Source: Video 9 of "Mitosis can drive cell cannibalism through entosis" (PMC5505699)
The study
The authors grow human epithelial cells attached to a dish and ask what affects cell shape, cell division and interactions between neighbouring cells, including entosis, a process in which one live cell comes to lie inside another. They alter small GTPases or add drugs, and follow cells by live and fixed microscopy.

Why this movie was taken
It belongs to the drug experiments. Adherent 16HBE human bronchial epithelial cells are treated with 1 µM taxol (paclitaxel), a drug that stabilises microtubules. Single panel, greyscale DIC from widefield timelapse (20x objective); no fluorescent marker is shown. The methods give one image every 8 min. The printed clock is hours:minutes and runs from 00:00 to 06:40; how long taxol had been present at 00:00 is not stated. A white "1" and a yellow "2" in the first frame mark two cells to follow. No scale bar is visible in the frames supplied.

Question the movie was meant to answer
How do the two numbered cells behave in taxol, in shape, in division state and in relation to each other, and when do any changes occur?

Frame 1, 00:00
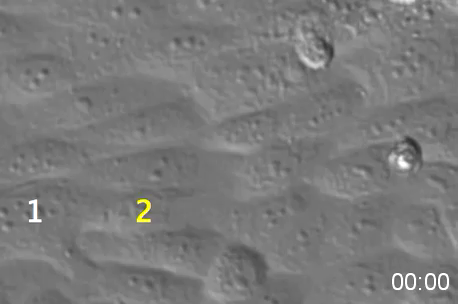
The 16HBE cells form a near-continuous epithelial sheet, held to the dish by integrin adhesions and to one another by cadherin junctions. Cells 1 and 2 both appear to be in interphase: they lie flat among spread neighbours, and the small paired or clustered bumps beside label 1 are probably nucleoli, which would mean an intact nucleus. Cell 2 is harder to stage because its label covers part of it, but nothing there is rounded, and neither cell lies inside the other.

Normally an epithelial cell entering mitosis loosens its substrate adhesions, stiffens its actomyosin cortex and rounds up, then divides and respreads within about an hour or so. Taxol suppresses the microtubule dynamics a spindle needs; in other cells this keeps the spindle checkpoint active, so cells stay rounded for hours, then die or slip out undivided. Entosis is known to need cadherin contacts and Rho-driven contractility, usually after matrix detachment, so the test is whether prolonged rounding changes how neighbours interact.

A few other cells are already raised and rounded. The large one below and to the right of cell 2 could be mitotic; the small, highly refractile one could equally be dying. DIC without a DNA marker cannot settle either.

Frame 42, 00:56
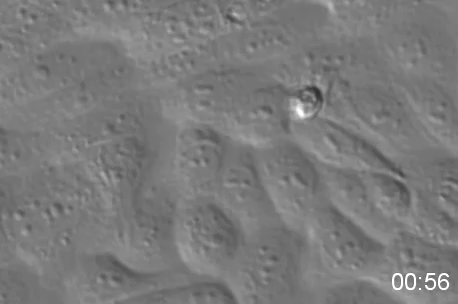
Cell 2 begins to change while cell 1 stays flat. The row of large nucleolus-like bumps beside label 1 stays nearly in place through 00:56, as an interphase nucleus would. The cell that lay under label 2 drifts left and upward by about half a rounded cell's width, and by 00:48–00:56 it is a coarse granular patch just to the right of cell 1, without distinct nucleolus-like bumps. Nucleoli fade as a nucleus prepares to break down, so early mitotic entry is possible. Granular cytoplasm lying over the nucleus would look the same, and the cell has not yet risen. The labels go after 00:08, so these identities come from following texture from image to image.

The epithelial sheet rearranges around them, and no cell visibly divides. Cells on the right shift left and upward faster than the rest, which rules out stage drift as the whole explanation. As they converge, cells between become narrower and steeper-edged. Actomyosin pulling through cadherin junctions, together with crowding, could produce this; there is no untreated comparison here.

The domed cell remains low, oval and granular, which weakens my mitotic reading. The refractile cell stays round without dividing; dying and arrested both remain possible. The upper rounded cell leaves the field.

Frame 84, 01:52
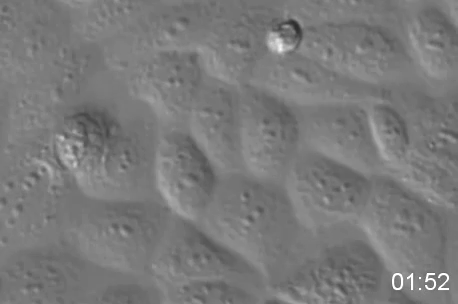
Cell 2 retracts and rises, the first convincing rounding in this movie. It is the granular patch to the right of cell 1 until 01:12 and a compact dome by 01:20, a speed that fits mitotic entry, when adhesions loosen and cortical actomyosin tightens. By 01:52 it is still raised and has not cleaved, but its surface is irregular and folded rather than a smooth sphere. Early mitosis is my leading guess; blebbing or dying would also fit, and about half an hour is too short to call taxol arrest.

Cell 1 stays flat, and its row of large nucleolus-like bumps now runs diagonally up to cell 2's lower left border. A third flat cell, with its own nucleolus-like bumps, presses against cell 2's lower right side. Cell 2 therefore touches both, and I see no engulfment.

The earlier domed cell narrows to a lens with clearer nucleolus-like bumps, so my mitotic suggestion for it was probably wrong: it looks like a crowded interphase cell. The refractile cell stays round and undivided as the sheet carries it upward.

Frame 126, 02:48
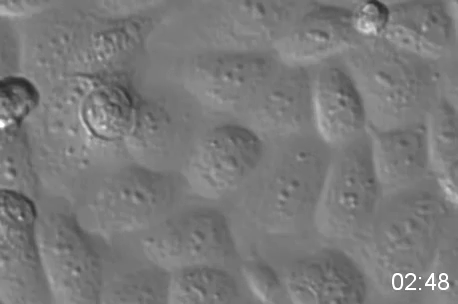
Cell 2 becomes near-spherical and cell 1 begins to wrap around it. An arc forms along cell 2's left border from 02:00–02:16, and by 02:48 a crisp, nearly complete rim encircles its granular body, with a second arc close outside it on the right. Cell 1's row of nucleolus-like bumps moves from cell 2's lower left to lie along its left side, and no border separates those bumps from the rim. Early engulfment by cell 1 would look like this: cell 1's cytoplasm spreads around the round cell while its nucleus is pushed aside. A cell 1 that merely covers cell 2 would look similar, because one DIC plane cannot show which membrane forms the rim.

Cell 2 has now been raised for about 88 minutes with no furrow. That is consistent with taxol holding the spindle checkpoint on, but the delay is still modest and chromosomes are not visible. The third flat cell still lies against its right side with its own nucleolus-like bumps.

The sheet now moves right and upward, farther on the right than the left. One central cell narrows to an upright lens but keeps nucleolus-like bumps, suggesting crowding in interphase. Two raised cells enter at the left edge; their rounding was not seen.

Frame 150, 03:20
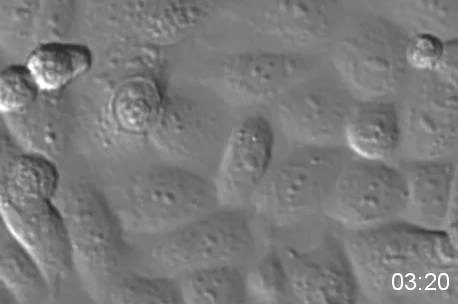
Cell 2 is still round and undivided two hours after it rose, with no furrow. That is longer than most unperturbed mitoses, so taxol-prolonged arrest becomes more plausible, though I can't see chromosomes.

Its enclosure by cell 1 also looks closer. The rim now encloses most of the granular body, and granular cytoplasm reaches it on several sides. Between 02:48 and 03:20 the bumps that appear to be cell 1's nucleoli shift from cell 2's left side to lie partly above it, as if the nucleus were pushed around the incoming cell. Early entosis gains support; a cell lying beneath flat cell 1 would look similar. Cell 2 has only about half the light-and-dark relief of the free rounded cells at the left edge, but that has been so since it rose, so low relief doesn't show when it sank.

Elsewhere, the central cell narrows into an upright lens while an upper-right lens-shaped cell shortens into a compact dome and the cell below it broadens. Both reshaped cells keep nucleolus-like bumps, suggesting crowding and contractility rather than mitosis. The left-edge rounded cells arrive from outside the field, so their contact doesn't show a division.

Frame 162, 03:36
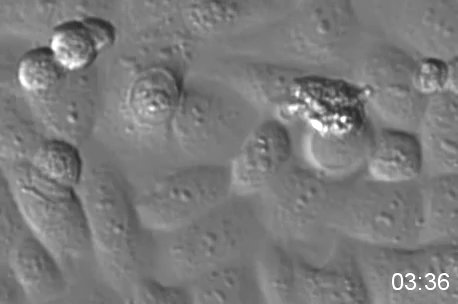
Cell 2 still hasn't cleaved, about 2 h 16 min after rising. Its rim still surrounds a low-relief granular body, and the bumps that are probably cell 1's nucleoli now form a loose arc above it within the same cytoplasm. Prolonged arrest and enclosure by cell 1 both remain possible together; the third cell stays separate, pressed against the right side behind its own border.

The striking newcomer is probably a dead cell or debris lying over the sheet. A coarse, refractile clump with a smooth, clear, balloon-like body appears between the central lens-shaped cell and the domed cell. Only flat cells occupied that area at 03:28, with no rounding or blebbing beforehand, so death in place seems less likely than arrival from elsewhere, though 8 min could hide rapid lysis. Water entering through a failing membrane could inflate such a bleb; the clear body is not evidence of an entotic vacuole.

At upper left, the tapered rounded cell now looks like a sphere overlapping a smaller body. An internal border was already visible at 03:20, so two cells shifting apart is likelier than a division. The sheet shears, left side upward and right side downward, while the central cell shortens but keeps its nucleolus-like bumps.

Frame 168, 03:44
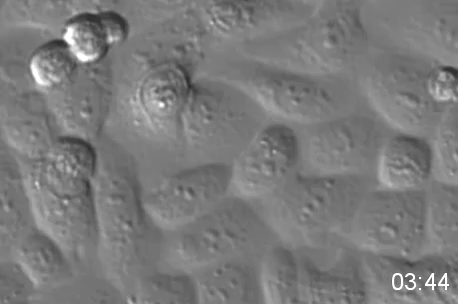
The refractile clump and its balloon-like body are gone within 8 min, so they were probably a dead cell or debris drifting past in the medium. The flat cells now visible there are intact and keep nucleolus-like bumps, so nothing died in place.

At the left, the raised cell below the rounded cluster changes its contact with an elongated neighbour. The folds that separated them at 03:36 are no longer distinct, and its granular body now overlaps the neighbour's upper end. It may be pushing into that cell, as in early entosis, or simply riding over it; one DIC plane can't tell.

Cell 2 remains uncleaved about 2 h 24 min after rising. Its left border now looks more clearly doubled, as two closely apposed membranes would, and cell 1's probable nucleoli still arc above the ring. Together these modestly support enclosure in cell 1, although a focus shift could double a border. The right-hand domed cell gains wavy surface ridges, probably cortical folding under crowding, without dividing.

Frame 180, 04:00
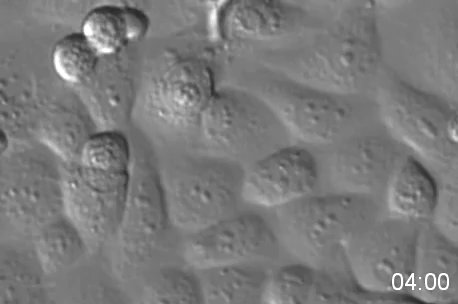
The raised cell beside the elongated neighbour is now better explained as partly overlapped than as simply pressed against it. By 03:52 a border crosses its granular body again, and at 04:00 part stands above that line as a dome while a curved outline continues below it, within the neighbour's upper end. A neighbour's edge advancing over a half-internalised cell would give this pattern, as in entosis, but a cell tucked beneath that edge would too.

Cell 2 is still uncleaved about 2 h 40 min after rising. Its doubled left border fades by 04:00, so that detail weakens, though a focus change could hide it. Cell 1's probable nucleoli remain as a crescent above the ring, so the enclosure reading doesn't depend on the doubled border alone.

At the top edge, a flat cell rises abruptly between 03:52 and 04:00, gaining a steep margin. This could be mitotic rounding or contractile retraction; an oval, nucleus-like outline seems to persist. The central and right-hand domed cells reshape without dividing, and the latter loses its ridges, so that folding was transient.

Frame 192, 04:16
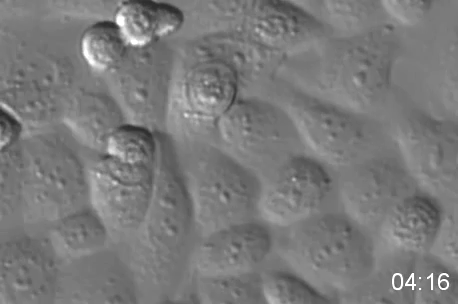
Cell 2 now looks convincingly enclosed in cell 1, still uncleaved about 2 h 56 min after rising. Its steep right-hand border at 04:00 softens by 04:08, and by 04:16 a nearly complete double ring surrounds its granular body. One cell outline, steep on the left, contains both the ring and the nucleolus-like bumps that now lie directly above it. Those bumps probably belong to cell 1, displaced from cell 2's lower left, where they lay at 01:52. An occupant in a host's vacuole, with the host nucleus pushed aside, would give this pattern, so entosis gains support over simple rounding. A cell covered by flat cell 1 remains possible.

The raised cell beside the elongated neighbour keeps both its exposed dome and the curved outline below. The dividing border becomes notched, but the cell does not clearly sink farther.

The top-edge cell is flat again by 04:08, with its nucleus-like outline intact, so its rise was probably brief contraction, not mitotic rounding. The right-hand domed cell loses its point and becomes round and coarsely textured, hiding its nucleolus-like bumps. Mitotic entry is possible, but its earlier ridges were transient, so cortical folding could explain this too.

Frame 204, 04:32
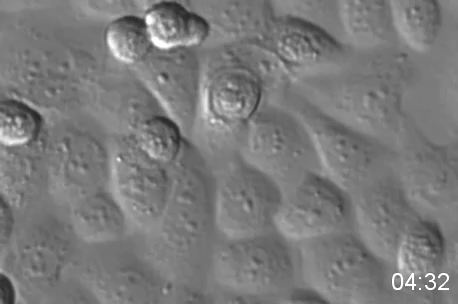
Cell 2's enclosure in cell 1 holds steady. Its nested rings persist at all three time points while the sheet moves right, making a focus flicker less likely, and it remains uncleaved about 3 h 12 min after rising. The nucleolus-like bumps, probably cell 1's, now reach from above the ring to its upper right, inside the cytoplasm that surrounds it. An internal cell displacing its host's nucleus would explain this. Enclosure is the better explanation, though not proven. The former top-edge cell now lies just beyond those bumps, with its own granular nucleus and its own border.

The raised cell beside the elongated neighbour shows no steady sinking. At 04:24 its dome broadens and the dividing border blurs. By 04:32 it is a more compact dome over the neighbour's upper right shoulder, and the curved outline below is less distinct. It may lie over or under its neighbour's edge, although a reversed early entosis would look similar.

The right-hand domed cell stretches upright instead of becoming spherical, which weakens mitotic entry.

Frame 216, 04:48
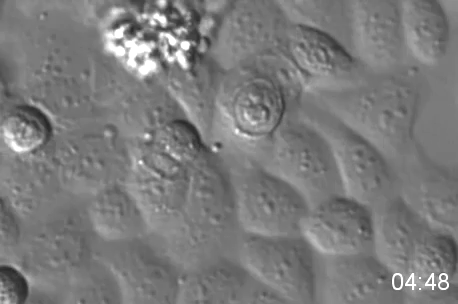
A rounded cell in the upper cluster probably breaks up between 04:32 and 04:40. A large, smooth sphere and a smaller body beside it are replaced within 8 min by a knot of bead-like refractile blebs in the same place, while the left sphere stays intact. Apoptotic blebbing can fragment a rounded cell this fast. Another large clump appears at 04:40 over flat cells and is gone from there by 04:48, exposing intact cells, so drifting dead material is also present. At 04:48 such material hides the whole cluster, so debris landing on living cells remains an alternative.

The raised cell beside the elongated neighbour has not simply drawn out of the overlap. By 04:40 its lower left margin blurs into the neighbour, and at 04:48 a distinct oval outline lies just below its exposed dome, within the neighbour's upper end. This could be a partly internalised portion, a vacuole or a bleb trapped under the neighbour's edge.

Cell 2 remains uncleaved about 3 h 28 min after rising. Its concentric outlines persist as its steep left border softens, and cell 1's probable nucleoli sit at the upper right of the ring in the surrounding cytoplasm. This further supports enclosure, while its mitotic state stays unknown.

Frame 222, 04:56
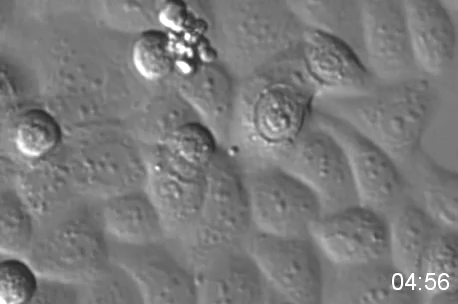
Dead or dying material clears from the upper cluster, exposing the left sphere smooth-edged and intact, so the whole cluster was not breaking up at 04:48. A compact knot of refractile beads still sits where the larger sphere stood at 04:32, with a small round body above it, and no comparable intact sphere reappears there. That favours one cluster cell having fragmented by apoptosis at about 04:40, a known outcome of prolonged taxol arrest. Debris stuck to the cells isn't excluded, and this cell's arrest was never seen to begin.

Beside the elongated neighbour, the raised cell keeps its exposed dome, but the distinct oval beneath it gives way to wavy folds above the neighbour's nucleolus-like bumps. The oval was thus more likely a transient bleb, vacuole or membrane fold than a stable internalised portion, and partial enclosure weakens.

Cell 2, the ringed cell, remains uncleaved about 3 h 36 min after rising. Small granules now dot its rim, and cell 1's cytoplasm looks thinnest on the right, where a steep border meets neighbouring cells. Cell 1's probable nucleoli lie between the ring and the former top-edge cell, now a dome. Enclosure still fits, with cell 1 perhaps stretched around its occupant.

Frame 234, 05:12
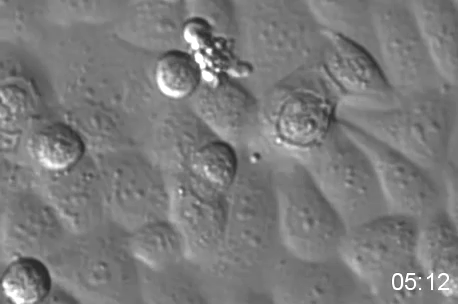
A flat cell beneath the upper cluster may be entering mitosis. Its nucleolus-like bumps fade by 05:04 and are indistinct at 05:12, leaving granular cytoplasm and a more domed body. Nucleoli normally disappear as the nucleus breaks down, but a cell merely thickening or leaving focus could look similar, and it has not rounded.

The ringed cell, now right of centre as the sheet travels right and downward, remains uncleaved about 3 h 52 min after rising. Its smooth inner ring turns angular and wavy by 05:12, while surrounding cytoplasm and outer outlines persist. A slackening or folding vacuole and inner-cell membrane would fit enclosure; nothing shows the occupant dying or escaping.

The raised cell beside the elongated neighbour overlaps it in an oval at 05:04, then bulges as a fuller dome by 05:12, so it still shows no steady internalisation.

The refractile beads travel with the intact rounded cell, so they are attached, whether dying cell or adherent debris. Another rimmed, granular cell enters at the left edge; its history is unseen.

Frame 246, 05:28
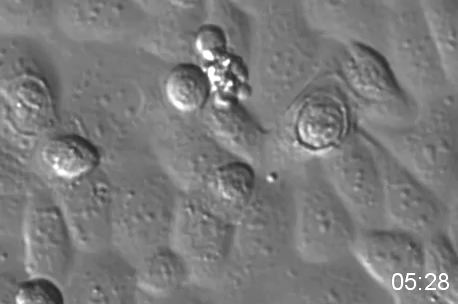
The ringed cell now looks more like an occupant inside a taut vacuole, and it is still uncleaved about 4 h 8 min after rising. Its angular, wavy rim becomes a smooth, sharp, nearly complete ring by 05:28, with a second arc close outside it on the right and host-like cytoplasm beyond. The slackening I suggested at 05:12 was therefore transient. A straight edge of the surrounding cell tents away at upper left from 05:20, as if its cortex were stretched around the occupant. Entosis fits well, though a covering neighbour isn't excluded.

The flat cell beneath the upper cluster narrows and gains a sharp straight edge instead of rounding, which weakens mitotic entry and favours contraction or crowding.

The raised cell beside the elongated neighbour exposes a smaller dome, its lower side merging with that neighbour. Given its earlier reversals, this isn't yet progressive internalisation.

The rimmed cell at the left edge, now fully visible, shows nested outlines around granular cytoplasm, making it a second possible cell-in-cell pair.

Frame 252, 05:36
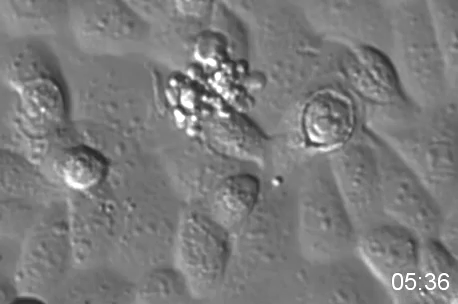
A rounded cell in the upper cluster probably bursts into apoptotic blebbing. At 05:28 it is a smooth, intact sphere; by 05:36 coarse refractile blebs occupy its place and merge with the bead-like knot beside it. Caspase-driven actomyosin contraction tears membrane from cortex and can break up a cell this fast. Death after prolonged mitotic arrest is known in taxol, but this cell entered already rounded, so its arrest is unproven. Debris briefly hid the cluster at 04:40–04:48, so shifting fragments could be covering it again.

The ringed cell shows no such breakdown and remains uncleaved about 4 h 16 min after rising. Its double outline persists with a pointed lower left corner, but the tented edge of the surrounding cell is gone, so the cortical stretching I inferred was transient at most.

The raised cell beside the elongated neighbour now tapers toward that neighbour's upper shoulder across a clearer border, which again argues against internalisation. The left-edge pair's inner outline is less complete, so enclosure there stays tentative.

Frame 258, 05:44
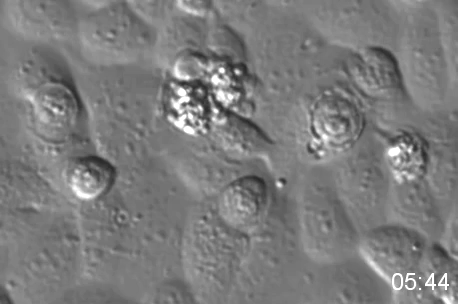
The dying material in the upper cluster now resolves into two compact, refractile, bead-filled bodies. The left one has a continuous outline, so it looks like one shrunken, blebbing cell rather than loose debris, which supports apoptosis. The smooth, pale sphere above it could be a large fluid-filled bleb or a surviving cell.

The ringed cell is still uncleaved about 4 h 24 min after rising. Its sharp, taut rim gives way to a smooth inner ring inside a beaded outer one, and small vesicles replace the pointed lower left corner. An occupant within a vesicle-studded host vacuole would fit, but early blebbing of either cell could also do this; the inner granular body has not broken up.

The left-edge pair regains a nearly complete inner oval, reviving possible enclosure. The raised cell beside the elongated neighbour again overlaps it as a broad oval, another reversal rather than steady entry. A refractile, blebbed body appears abruptly over flat cells to the right, more likely arriving dead than dying there.

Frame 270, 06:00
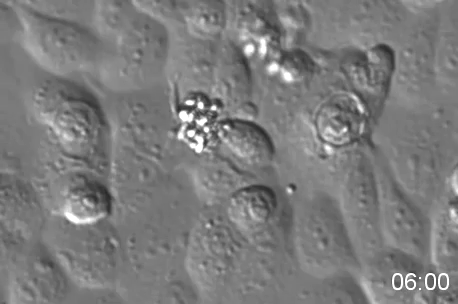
The dying upper cluster is losing material, probably by detachment. Both beaded bodies persist at 05:52, but by 06:00 only one compact clump remains; the other and the pale sphere have left, exposing flat cells. Blurred refractile beads now lie farther right, and could be the missing body lifted above the sheet or new debris. The blebbed body near the ringed cell vanished by 05:52, leaving intact cells, so it had indeed drifted in.

Cell 2, the ringed cell, remains uncleaved about 4 h 40 min after rising. Its beaded rim smooths into a sharp ring and the vesicles dwindle, which argues against the early blebbing I allowed and fits a stable occupant in a vacuole.

Beneath the clump, the flat cell that had tapered swells into a smooth, steep-edged oval without distinct nucleolus-like bumps, reviving possible mitotic entry; contraction also fits. The domed cell beside the ringed cell, which is the top-edge cell that rose briefly at 04:00, develops a deep cleft between two lobes. This may be a cortical fold as it is squeezed against cell 1; cytokinesis isn't established. The raised cell beside the elongated neighbour compacts again, without steady internalisation.

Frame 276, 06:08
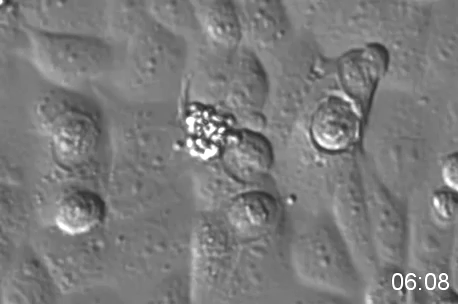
The cell beside the dying clump is rounding up, which strengthens mitotic entry. Its steep-edged oval at 06:00 becomes a compact, nearly spherical body by 06:08, with a crisp lower border and coarse internal texture but no distinct nucleolus-like bumps. Cortical actomyosin tightening as the nucleus breaks down would do this. This cell has reversed its shape before, though, and chromosomes can't be seen, so contraction remains possible. The clump against it stays compact and finely beaded, as an apoptotic remnant would.

The blurred beads farther right have gone, leaving intact flat cells, so they were floating material.

Cell 2 remains uncleaved about 4 h 48 min after rising. Its rim darkens and its inner outline stays nearly complete, without blebbing. The domed neighbour's cleft now looks like an oval body under a curved cap, which argues against cytokinesis and suggests a fold or two overlapping cells. Its tapering edge runs along the ringed cell's right side. It arrived as a separate cell with its own nucleus after cell 2 was already ringed, so it is more likely pressed against host cell 1 than part of the host.

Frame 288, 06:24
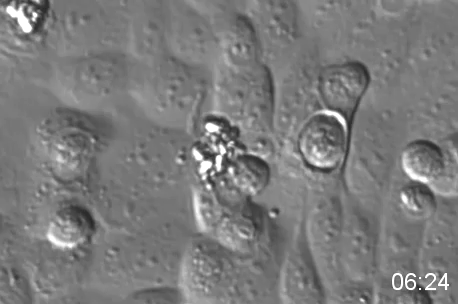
Cell 2 now looks most clearly like the occupant of a cell-in-cell pair. By 06:24 a clear crescent separates its intact granular body from the sharp rim at upper right, as a vacuolar space would, and it remains uncleaved about 5 h 4 min after rising. Cell 1 remains the likely host, its granular cytoplasm spreading left of and below the ring, although its nucleus can no longer be picked out.

The domed neighbour loses its cap and cleft and becomes one smooth body, tapering into a thin strip along the ringed cell's right side. It looks like a separate cell squeezed against the host, rather than the host's displaced nucleus; the strip alone can't show whose membrane it is.

The cell beside the dying clump doesn't keep its spherical shape. It draws out a straight-edged lower portion by 06:16, then leaves a smaller dome over a blurred base, so my case for mitotic entry at 06:08 weakens.

The raised cell below loses its steep dome and exposes a nucleolus-like structure, suggesting respreading or overlap rather than internalisation. The two rounded cells entering at the right have unseen histories.

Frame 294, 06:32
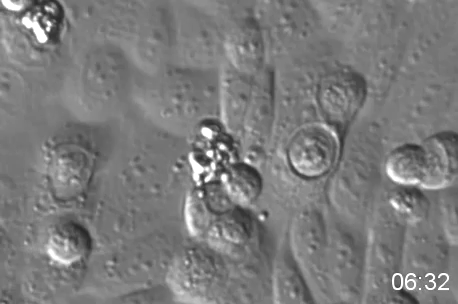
The occupant, cell 2, now sits within an almost circular boundary. Its oval rim rounds up by 06:32, and a smooth inner outline follows it nearly all the way round, while the bright upper-right crescent thins to a narrow gap. A cell in a close-fitting vacuole under even tension would look like this. The domed neighbour softens but still tapers along the ringed cell's right side, staying the same distance from it, as a neighbour pressed against host cell 1 would. The occupant is uncleaved about 5 h 12 min after rising and shows no blebbing.

Under the apoptotic clump, the blurred base beside the small dome resolves into a second rounded, granular body with a curved lower border. It could be a separate cell, a lobe of the dome or a partly covered cell; no furrow was seen, so I wouldn't call it division.

The left-hand possible pair has a clearer but more angular inner boundary, with small vesicles around it, which keeps enclosure plausible. The raised cell below it stays rounded.

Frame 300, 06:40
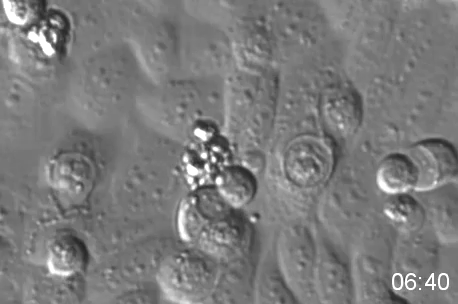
The probable cell-in-cell pair ends the movie intact. The occupant, cell 2, uncleaved about 5 h 20 min after rising, keeps nested circular outlines around its granular body. Its light-and-dark relief falls to about half its 06:16 level, as a spherical vacuole more evenly surrounded by host cytoplasm might show, though focus could contribute. The domed neighbour stays in contact at about the same distance, and its thin strip along the ringed cell is less distinct, which further weakens any case that it is the host. Cell 1 remains the likely host.

In the left-edge pair, the inner body rounds up at the upper end, leaving a pointed, vesicle-lined region below. An occupant contracting within a larger vacuole would fit, as would a cell retracting beneath its neighbour.

At the right, one rounded cell becomes a compact sphere with a complete border against its overlapping partner. They arrived already paired, so this isn't evidence of division.

The movie therefore supports prolonged rounding of cell 2 with probable entosis into cell 1. Mitotic arrest remains inferred.

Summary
16HBE cells form an epithelial sheet, bound to the dish by integrins and to each other by cadherins, that keeps rearranging as neighbours pull and crowd. Normally a mitotic cell rounds up, divides and respreads in about an hour; in the study's Cdc42-depleted 16HBE movie, a cell compact and raised by 01:28–01:36 divides by 02:16. Taxol prevents normal spindle assembly, and other cells then arrest and die or slip out undivided (PMC4868679).

Here cell 2 rises between 01:12 and 01:20, is near-spherical by 02:48, and never visibly cleaves through 06:40, about 5 h 20 min. Cell 1 stays flat. From 02:00 to 02:48 a rim forms around cell 2 within cell 1's cytoplasm, and nucleolus-like bumps that probably mark cell 1's nucleus pass from cell 2's lower left to above it and then to its upper right by 04:32. Nested outlines are nearly complete by 04:16 and largely persist, as expected of a live cell in a host's vacuole. A domed cell that later presses against the pair is a separate neighbour.

A left-edge pair may be a second cell-in-cell structure, while another raised cell repeatedly overlaps its neighbour without steady entry. Two already rounded cells in the upper cluster probably fragment by apoptosis, at 04:32–04:40 and 05:28–05:36. I saw no convincing division.

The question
Largely answered, with identity resting on following cell texture after the labels vanish at 00:08. Cell 1 stays flat with nucleolus-like bumps, so it looks interphase. Cell 2 starts flat, becomes a granular patch by 00:48–00:56, rounds at 01:20, and stays uncleaved to the end. They begin as separate neighbours, are in contact by 01:52, and cell 1 appears to enclose cell 2 progressively from 02:00, convincingly by 04:16. The pair is intact at 06:40.

Cell 2's prolonged rounding is clear; mitotic arrest is inferred, since chromosomes are unseen, and once enclosed a cell may stay round whether or not it is still in mitosis. Entosis is probable, but one DIC plane can't exclude cell 1 covering cell 2. The link between early and late nucleolus-like bumps is weakest around 03:20–03:28. Without an untreated comparison, taxol's role is untested here.

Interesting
1. The ringed cell's rim becomes beaded with vesicles at 05:44, then smooths by 06:00; vesicles also line the left-edge pair at 06:40. Host endosomes or lysosomes might be docking on an entotic vacuole, or membrane might be blebbing. Low confidence. Test with membrane-labelled host and occupant, plus LAMP1 and LC3 reporters.

2. The raised cell beside the elongated neighbour shifts repeatedly between overlap and a fuller dome (03:44–06:00). Entosis may stall or reverse, perhaps when contractility or adhesion is insufficient, or the cell may simply ride over its neighbour. The reversals are clear; their cause is not. Test with confocal stacks, a myosin reporter, and ROCK or E-cadherin perturbation.

3. Rounded cells differ in fate: two probably fragment, by 04:40 and by 05:36, while enclosed cell 2 survives. Enclosure might protect it, or the cells may differ in arrest time or death threshold. Low confidence, from single cells. Test with H2B and caspase reporters, comparing many enclosed and free cells rounded for equal times.

